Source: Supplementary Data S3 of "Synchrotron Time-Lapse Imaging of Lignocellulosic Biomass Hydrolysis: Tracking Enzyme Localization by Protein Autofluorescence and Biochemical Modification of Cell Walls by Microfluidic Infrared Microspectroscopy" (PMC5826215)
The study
The authors put a cellulase preparation (Celluclast, which also has xylanase activity) on fixed, paraffin-embedded, dewaxed maize stem cross-sections, 16 µm thick and cleared of starch and protein, and follow enzymes and cell walls without any labelling.

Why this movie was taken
It is one of two 10× experiments with enzyme, at room temperature in a closed quartz cell. Single panel, full-field deep-UV autofluorescence (excitation 275 nm), corrected for background and uneven illumination. Yellow: enzyme protein (327-353 nm). Blue: cell-wall phenolic compounds (420-480 nm). White: both together. The region sampled is near the rind, with parenchyma and vascular bundles. Images were taken about every 6 min, so many movie frames repeat; the printed clock runs from 0 to 61 min (whether 0 is enzyme addition or the first image is not stated). Field about 1.1 mm wide; no scale bar.

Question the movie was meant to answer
Where is the enzyme relative to the walls of different cell types, and what happens to enzyme signal and walls over time?

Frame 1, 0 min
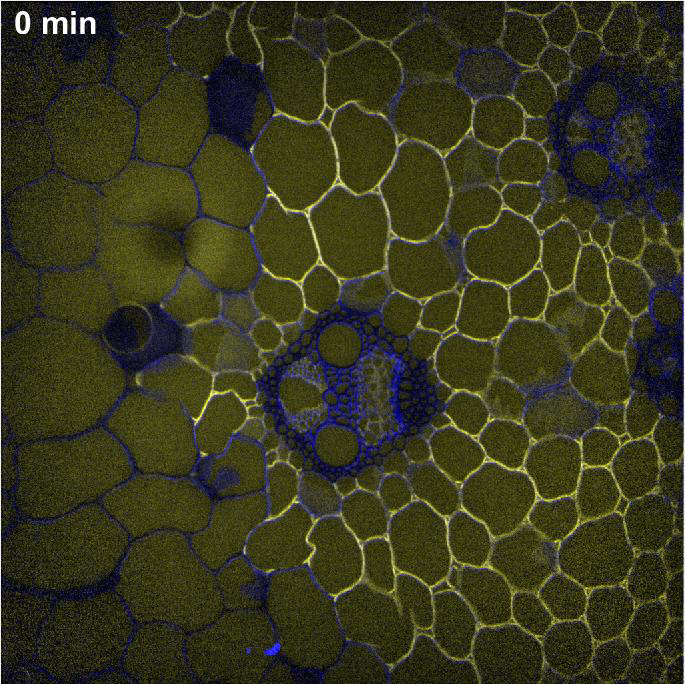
The subject here is a dead maize wall skeleton in a bath of active enzyme: with no living cells, any change must come from protein binding, wall chemistry or physical displacement. Cellulases bind cellulose and cut it to soluble sugars, while xylanase attacks the surrounding xylan. Lignin and ferulates, which give the phenolic signal, limit access. The experiment asks which walls capture enzyme and whether those walls then break down.

The central bundle points its protoxylem lacuna toward the larger pith-side cells and its phloem toward the rind. Its two metaxylem vessels and fibre sheath are strongly phenolic with little enzyme, consistent with lignified walls resisting binding, whereas phloem carries a modest mixed signal.

Enzyme has already adsorbed at clock 0: many parenchyma walls around the bundle and toward the rind exceed the diffuse protein signal in their lumens. Pith-side parenchyma walls remain mainly phenolic although protein fills their lumens too, so lack of solution alone cannot explain the contrast. Wall composition probably does: maize internodes typically carry a ring of poorly lignified parenchyma between a lignified rind and pith [PMC6667141], and the coated cells lie where that ring would be. Two almost protein-free lumens, one holding a protein-rimmed sphere, are probably unwetted; their phenolic haze is about twice that of open lumens, so trapped air probably sits against an end wall or other residue. Hazy phenolic lumens elsewhere are probably end walls caught within the section. The walls form a largely continuous network, with no digestion yet demonstrable.

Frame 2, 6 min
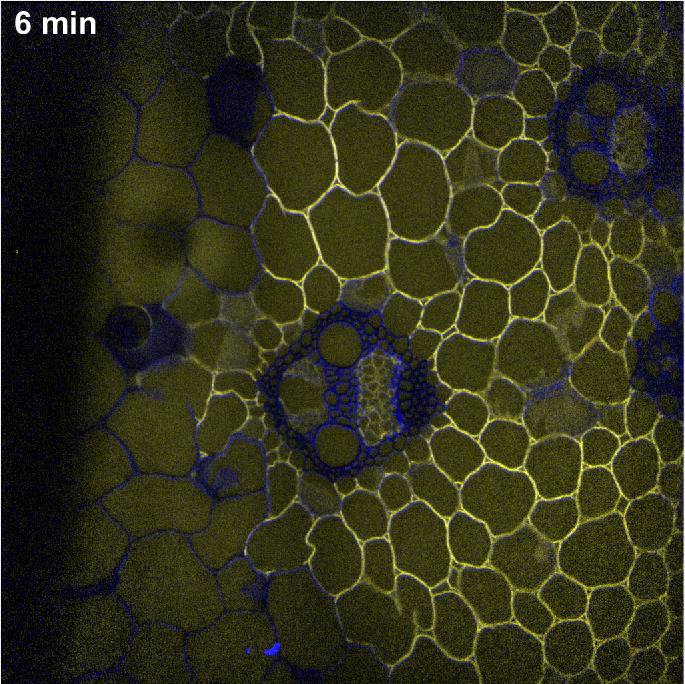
Enzyme is still loading, most strikingly onto the phloem, which lagged behind the surrounding parenchyma. In the central bundle and the one nearer the rind, the mixed phloem signal shifts toward protein, and the small sieve-element and companion-cell walls stand out as a protein-rich mesh. Phloem walls are typically thin and unlignified, so their cellulose and xylan should be accessible. The delay probably reflects slow penetration into small, tightly packed cells, although fading phenolic signal exaggerates the shift. The adjoining fibre sheath and metaxylem walls remain mainly phenolic, which fits lignin restricting binding within the same bundle.

Parenchyma toward the rind also loads further: the protein signal of its side walls above their lumens rises by nearly a fifth while lumen and phenolic signals stay level, so its binding sites were not yet full at clock 0. Its outlines remain intact, while the visible pith-side walls still capture little, so binding has not yet produced visible breakdown. The loss of both signals at the pith-side edge cuts across walls and lumens alike, indicating lost illumination rather than digestion.

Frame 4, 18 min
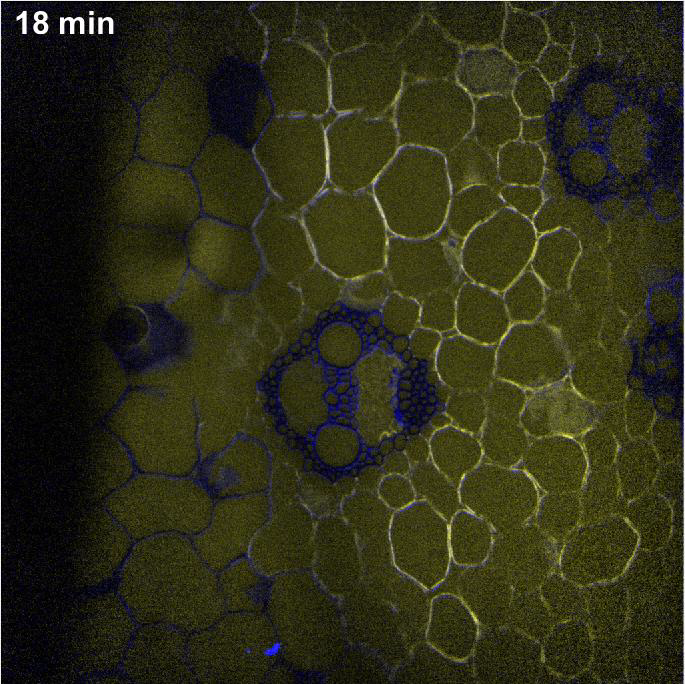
The enzyme-coated walls are now breaking down, and it is the tissues that captured enzyme that are failing. Phloem goes early: its mesh blurs by 12 min and is nearly gone by 18, along with the thin-walled tissue lining the protoxylem lacuna. Rindward parenchyma mostly fades at first, keeping about nine-tenths of its starting coat at 12 min; by 18 min only about two-fifths remains, and many walls thin, break or vanish, leaving isolated cell outlines and open gaps. A folded wall above the bundle straightens and splits into segments, suggesting mechanical release as its supports weaken.

Cellulase and xylanase are probably dissolving the cellulose-xylan network and freeing bound enzyme, since protein signal persists in the lumens and the gaps. Surviving walls lose roughly a third of their protein signal relative to phenolics between 6 and 18 min, consistent with enzyme leaving before the phenolic residue. Desorption or bleaching alone would not explain broken outlines, and sharp fibre and metaxylem walls argue against general defocus. These lignified walls and the low-binding pith-side walls remain intact, which links binding to digestion.

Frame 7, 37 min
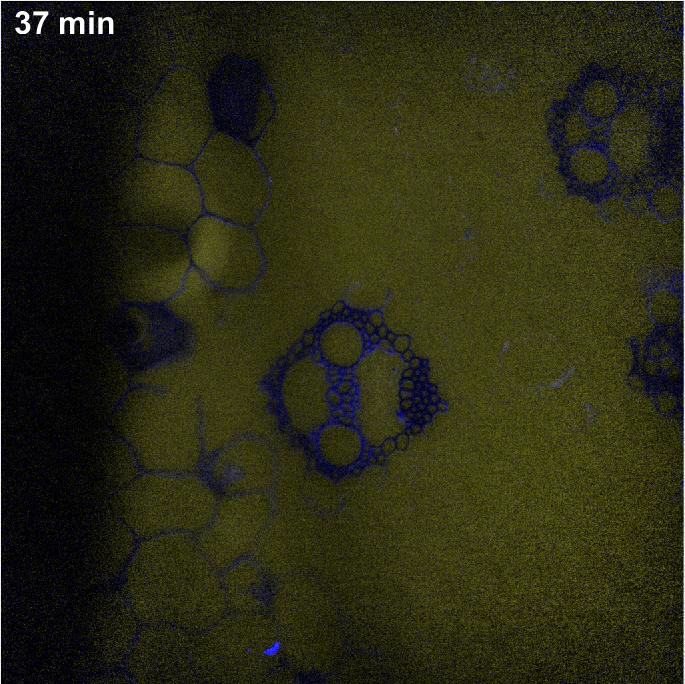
The enzyme has now almost completely dismantled the rindward parenchyma. Most of the loss comes by 24 min, when closed outlines become broken arcs and one cell above the bundle narrows; by 31 min only scraps remain, and by 37 min almost none. At 24 min the protein and phenolic signals of some walls lie side by side, probably because loosened walls moved between the two exposures. Hydrolysis thus seems to weaken the network until it fragments, though some pieces may have drifted out of focus rather than dissolved. Enzyme leaves the walls before the phenolics do: the scraps at 31 min keep phenolic signal but only a weak protein coat, and by 37 min none is measurable, which suggests a ferulate-rich residue with few binding sites left.

Enzyme otherwise appears only as diffuse protein signal across the former tissue. Phloem remnants have cleared too, while lignified fibres and metaxylem persist. The bundle's pith-side margin blurs, mostly by 31 min, perhaps because it tilts without surrounding support. Pith-side parenchyma largely survives, but cells bordering the digested zone disappear and other walls fade, so its resistance is incomplete, although bleaching or defocus may contribute.

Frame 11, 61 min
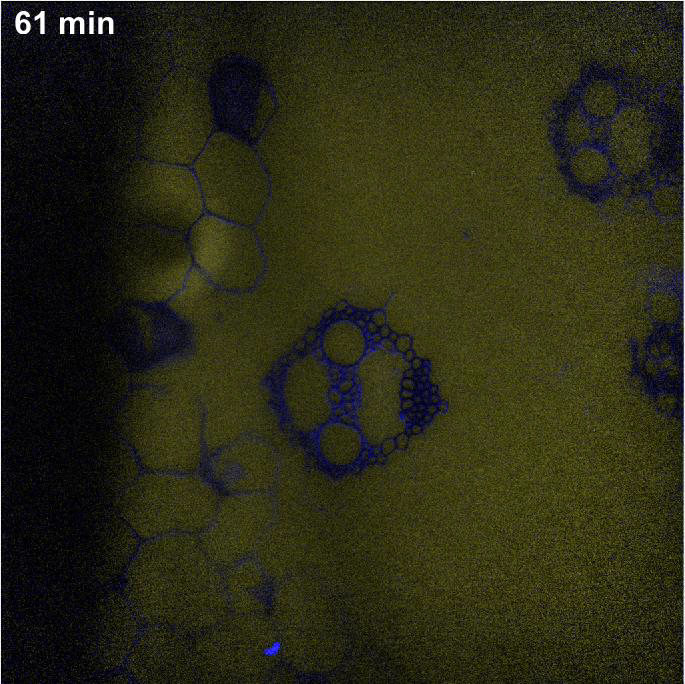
Digestion has reached a plateau: the accessible walls are gone, and what remains is largely the resistant tissue. The last rindward scraps mostly clear by 43 min; a curved scrap between the bundles lingers and fades to a trace by 61, and the faint arc of wall beside the central bundle is barely traceable by 49. Fibres, metaxylem and the small xylem cells between the vessels keep their outlines. The bundle's blurred pith-side margin worsens little, although the bundle still creeps one or two micrometres.

Enzyme still fills lumens and the cleared area, so its supply has not run out, although protein signal cannot report activity; product inhibition or UV damage could contribute. Lignified walls still gain no visible protein coat, consistent with poor access, although phenolics absorbing tryptophan emission could hide some bound enzyme.

Most remaining pith-side parenchyma outlines also persist, with some fading near the dim edge. The earlier losses there therefore did not begin a steady advance, and those walls look more resistant than I suggested.

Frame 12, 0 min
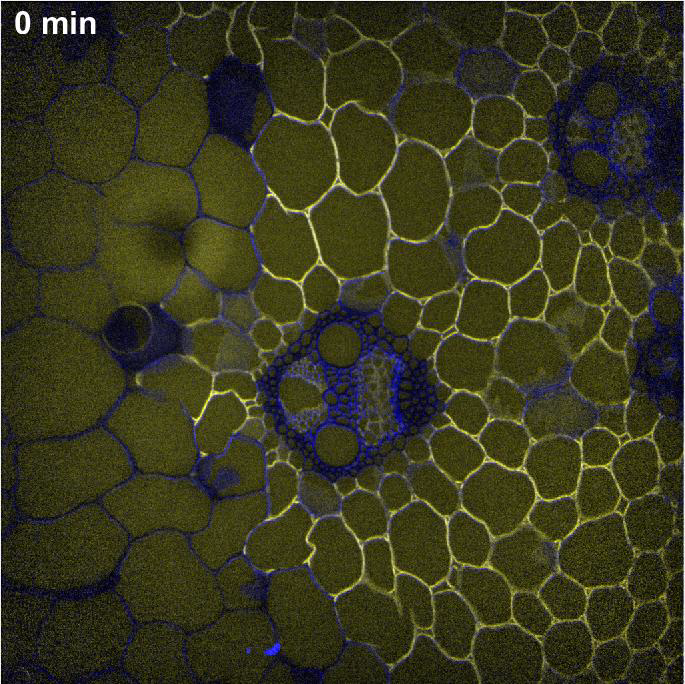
The maize walls have not regrown: the clock returns to 0 min because the movie restarts, restoring the phloem mesh, the lacuna lining and the enzyme-coated rindward parenchyma. The jump compares start with end directly and strengthens the link between early enzyme capture and later loss. Protein-coated walls are almost entirely gone by 61 min, whereas several boundary cells that began mainly phenolic still have closed outlines. The link is imperfect, because a large low-binding cell below the bundle also fades to a trace, so slower hydrolysis or lost support probably contributes.

The fibre sheath beside the phloem is spared: its flanks are already about one cell thick at 0 min, and the same chain of small, enzyme-poor cells is there at 61. What disappears around it is the coated parenchyma outside and most of the phenolic fringe against the phloem, so the bundle is stripped down to its lignified sheath rather than eroded into it. The two protein-poor pith-side lumens still exclude most enzyme at 61 min although the protein-rimmed sphere has gone, consistent with persistent trapped air, but not proof of it.

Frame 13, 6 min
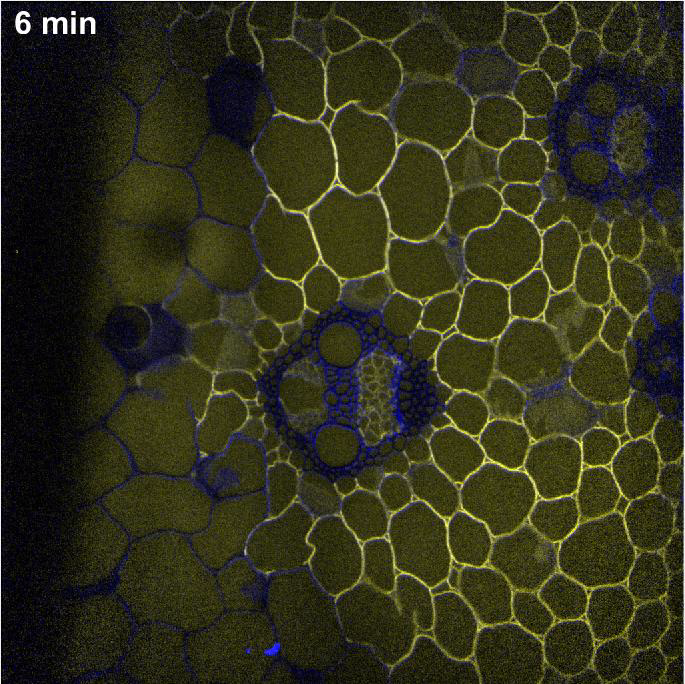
The same first six minutes replay here, so this is not a second experiment, but they show the two thin-walled tissues of the central bundle diverging. The phloem is still capturing enzyme, its small cell walls sharpening into a protein-rich mesh although nearby lumens dim. The tissue lining the protoxylem lacuna gains no enzyme beyond the surrounding solution and loses about two-fifths of its phenolic signal, roughly twice the drop in the xylem between the vessels, while its fine protein outlines persist. Its walls are probably losing phenolic-bearing material first. The open lacuna probably lets enzyme reach these walls from the start, whereas the tightly packed phloem loads later, although uneven illumination could add to the loss.

Phloem in the rindward bundle loads in parallel but more weakly, so the lag belongs to the tissue rather than to one bundle. Rindward parenchyma stays coated and closed, showing that capture precedes visible rupture. Coated walls on the pith side of the bundle dim slightly, but their lumens dim as well, so fading illumination may explain this better than enzyme release.

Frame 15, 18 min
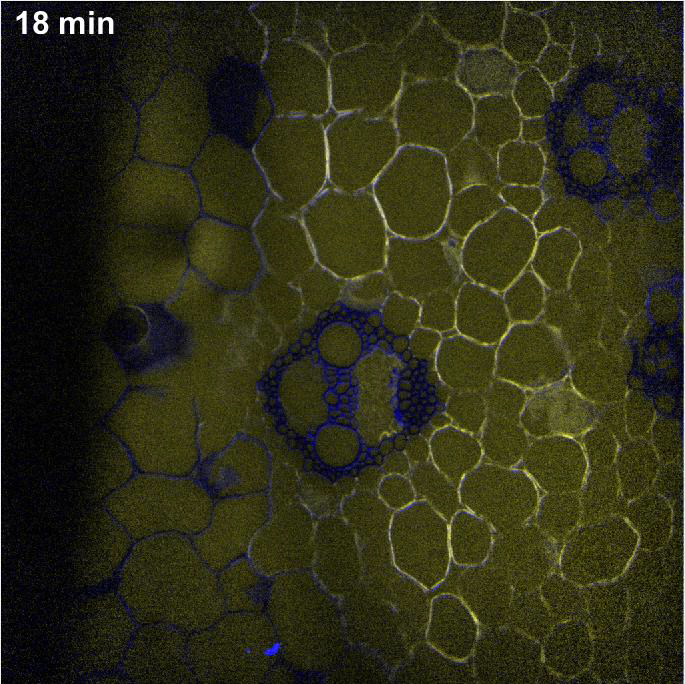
Enzymatic breakdown in this replay proceeds tissue by tissue. By 12 min the lacuna lining is almost gone while both phloem strands still hold protein, their meshes blurring; by 18 min both meshes have cleared apart from a protein-rich remnant at one edge of the central strand. Phloem in the two bundles therefore loads and fails at about the same times, which points to a property of the tissue rather than of its position. The small coated cells on the pith side of the central bundle keep their closed outlines at 6 min, lose much of their coat by 12 and largely vanish by 18, while low-binding walls beyond them persist, so their failure begins before that of most rindward cells.

Rindward parenchyma mostly breaks up after 12 min, but some cells keep nearly complete outlines as neighbours disappear. Below the bundle, two adjoining survivors keep a stronger shared wall, perhaps because both cells' wall layers remain there, whereas elsewhere a neighbour's layer has been lost.

Some hazy probable end walls instead become more protein-rich, suggesting delayed enzyme capture, although a focus shift could contribute.

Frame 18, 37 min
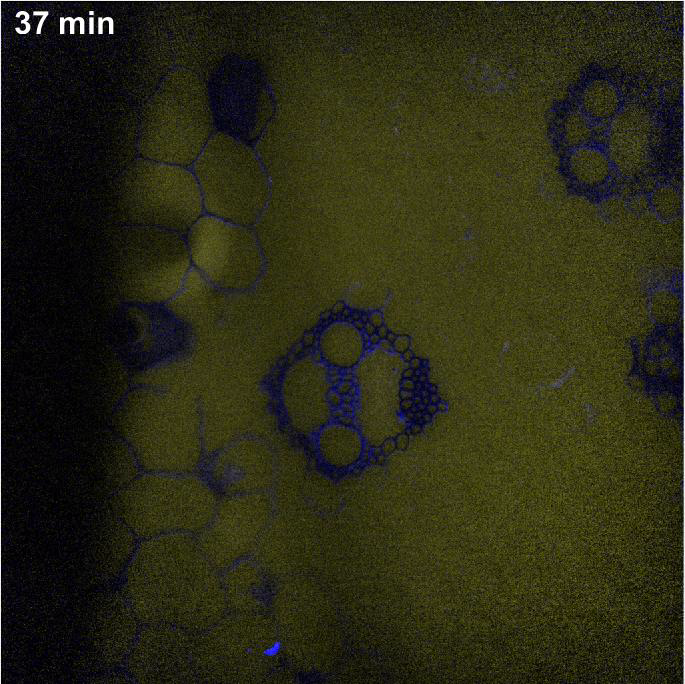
The enzyme removes the rindward parenchyma again in this replay, and the cell parts fail unevenly. Ordinary side walls break up by 24 min, but several probable end walls outlast them: the one nearest the rindward bundle is still a patch at 31 min and a faint trace at 37. The last curved scrap borders another such wall. End walls seen face-on probably last because they loaded enzyme late, or because they lie flat and were less easily pulled apart.

Within the central bundle, a strongly phenolic fringe between phloem and fibre cap, perhaps crushed protophloem, shrinks to a spot by 31 min. Phenolic signal alone therefore does not guarantee resistance; lignified fibres do persist. The cap and its one-cell-thick flanks barely change, even with the coated parenchyma outside them gone.

Pith-side walls below the trapped-air pocket blur as a group, while those above stay sharp, which suggests regional lifting or tilting more than digestion.

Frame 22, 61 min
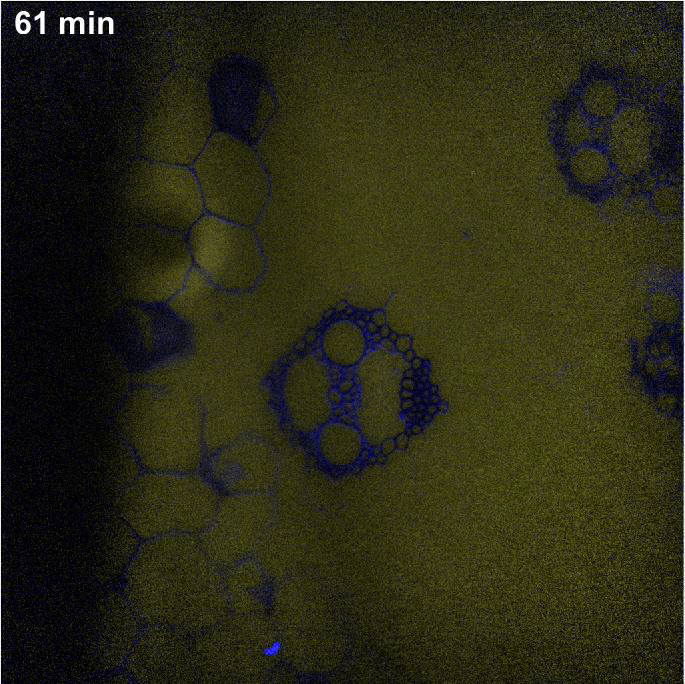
The last digestible wall is used up almost at once, and then the section hardly changes, so the plateau seems to reflect a lack of accessible wall rather than a lack of enzyme. Most scraps, including the probable end-wall patch near the rindward bundle, disappear by 43 min, while the protein signal stays diffuse. The curved scrap between the bundles lingers as a smear.

Of two wall stubs on the bundle's sheath, one vanishes and the other remains as a thin thread, perhaps because its attachment is more lignified. The phenolic spot against the fibre cap dims but is not lost, so a little resistant material probably remains there.

In the lower protein-poor pith-side lumen the round rim has already collapsed, and its protein now forms a curved band that shifts slightly, probably enzyme left behind by a vanished bubble; the upper pocket stays unchanged. Neighbouring pith-side walls, sharp or blurred, mostly keep their state and creep only about two micrometres further, so the earlier displacement has largely stopped.

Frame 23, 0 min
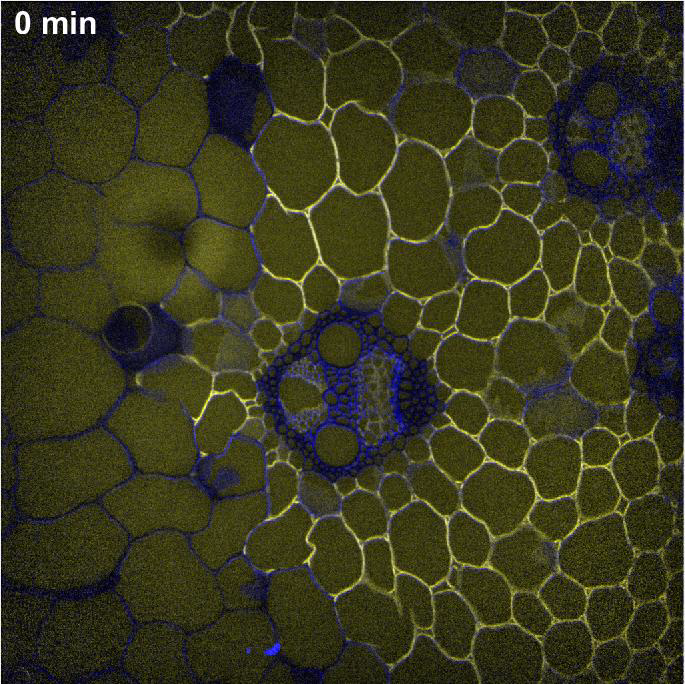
The movie has restarted, so the wall network at clock 0 is the undigested section again. Set against the end state, it shows that resistance is decided wall by wall. Several pith-side boundary cells begin with phenolic walls on their own outline and protein-coated walls joining them from rindward neighbours. By 61 min the coated walls are gone up to the junctions, while two cells above the lower trapped-air pocket keep closed outlines. The wall shared with a digested neighbour can therefore survive, perhaps because the pith-side cell's own layer is less accessible.

The lower protein-poor pocket stays roughly polygonal although its coated neighbours vanish, so its own walls probably persist where air limits enzyme contact. Uneven protein signal in nearby lumens occupies similar places at both times, suggesting optics or section relief rather than local enzyme use.

I should narrow my claim of pith-side persistence: deeper pith cells, visible at clock 0, lie in the dark zone by 61 min, so their fate is unknown.

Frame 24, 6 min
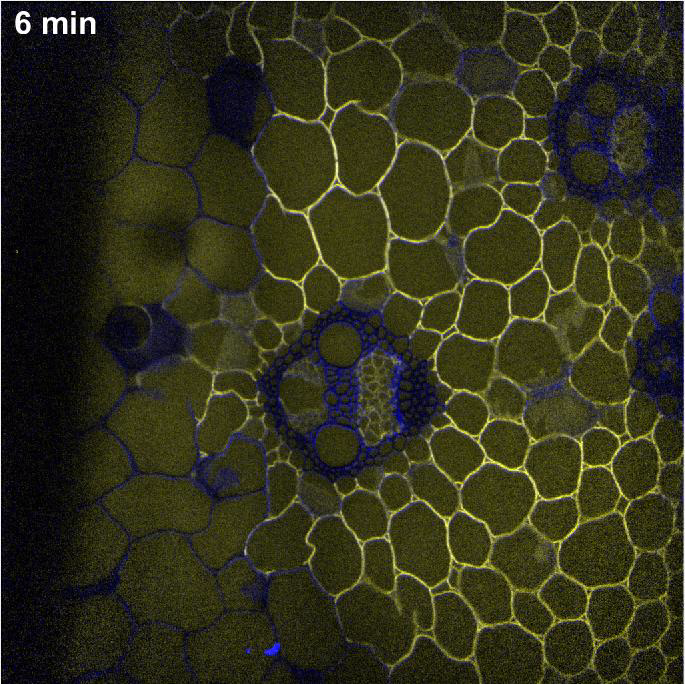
The maize parenchyma is still in its enzyme-capture phase in this replay, and some probable end walls take part earlier than I suggested. By 6 min, several hazy patches toward the rind gain protein signal while neighbouring open lumens stay level. I had noted this delayed loading only at 18 min, but it begins alongside phloem loading. Patches beside the central bundle's pith side lose phenolic signal but gain no protein beyond their dimming lumens, and one strongly phenolic patch near the rindward bundle barely changes, so end walls probably load at different rates.

Side walls seen edge-on present a long optical path through the section, whereas a face-on end wall is thin and may need more bound enzyme to stand out. The lag could therefore be partly optical, and phenolic fading may exaggerate the shift.

The coated cells beside the bundle's pith side dim but keep closed outlines, so they have not yet visibly ruptured. The protein-rimmed sphere holds its place, consistent with a trapped bubble still excluding enzyme.

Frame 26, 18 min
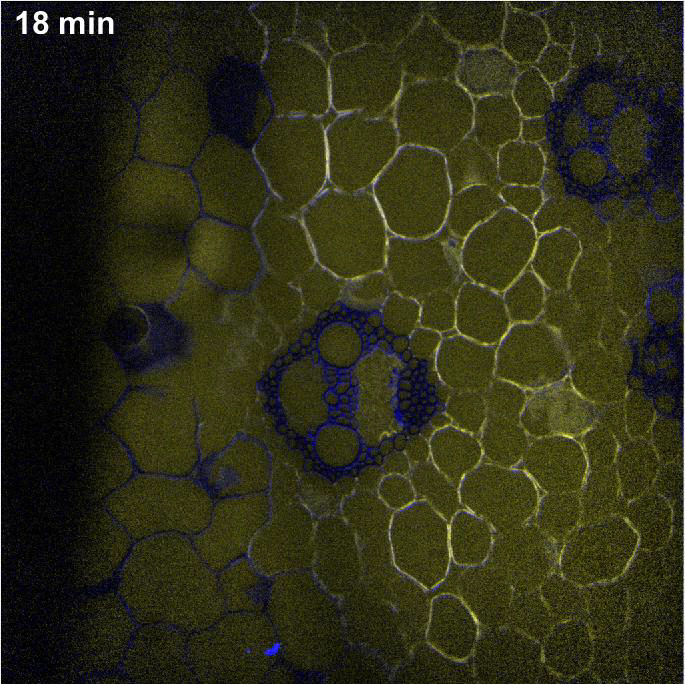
Enzymatic attack is now breaking the parenchyma wall by wall, and loss of protein coat foreshadows rupture. Below the bundle, the narrow cell beside the large survivor and several rindward neighbours dim by 12 min while still closed, then largely lose their outlines by 18. The pair of cells that survive still carry strong coats at 12 min. Within this tissue, how brightly a wall was coated at the start says almost nothing about its fate, but a bright coat at 12 min often marks wall that has yet to be consumed. Survivors may have had more wall material, or less accessible wall. The rule is imperfect, because some brightly coated cells toward the rind also lose much of their outline.

A second kinked wall, below the bundle, keeps its notch at 12 min but leaves only a faint, nearly straight trace at 18. Like the straightened fold above the bundle, it probably relaxes as neighbouring walls give way, although digestion of the notch itself could look similar.

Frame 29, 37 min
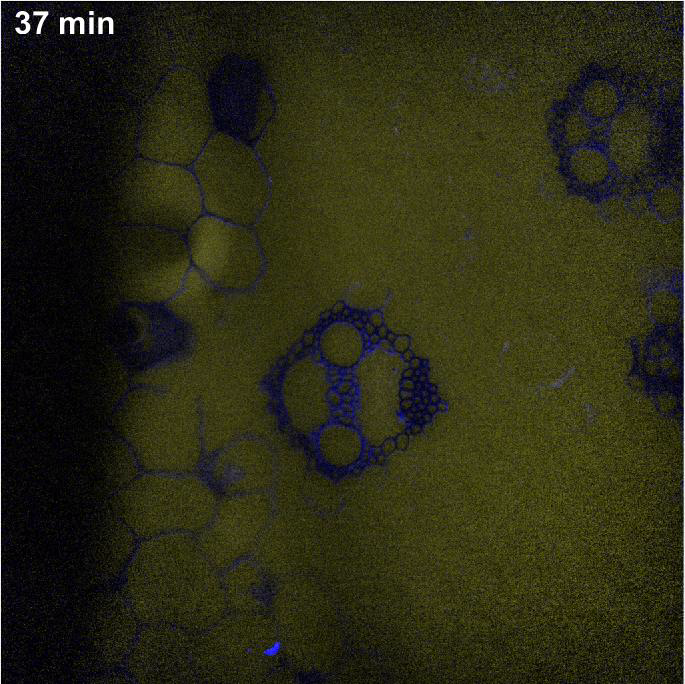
The enzyme takes apart the whole coated parenchyma in about two imaging steps, and the walls seem to dissolve mostly where they stand. Most cells open by 24 min, leaving scattered arcs, and by 31 min only short scraps remain. Those along the large cell above the bundle lie close to its last narrowed outline. The final curved scrap toward the rind keeps its place on the lower wall of its former cell from 18 to 37 min. Sideways drift therefore explains little of this loss, although lifting out of focus could still contribute.

A bright coat predicts survival less well than I proposed: several strongly coated cells at 18 min, including one far toward the rind, are nearly gone by 24, while similarly coated ones persist. Wall thickness or accessibility probably matters too.

No protein-rich halo remains around vanishing walls, so released enzyme probably disperses between images.

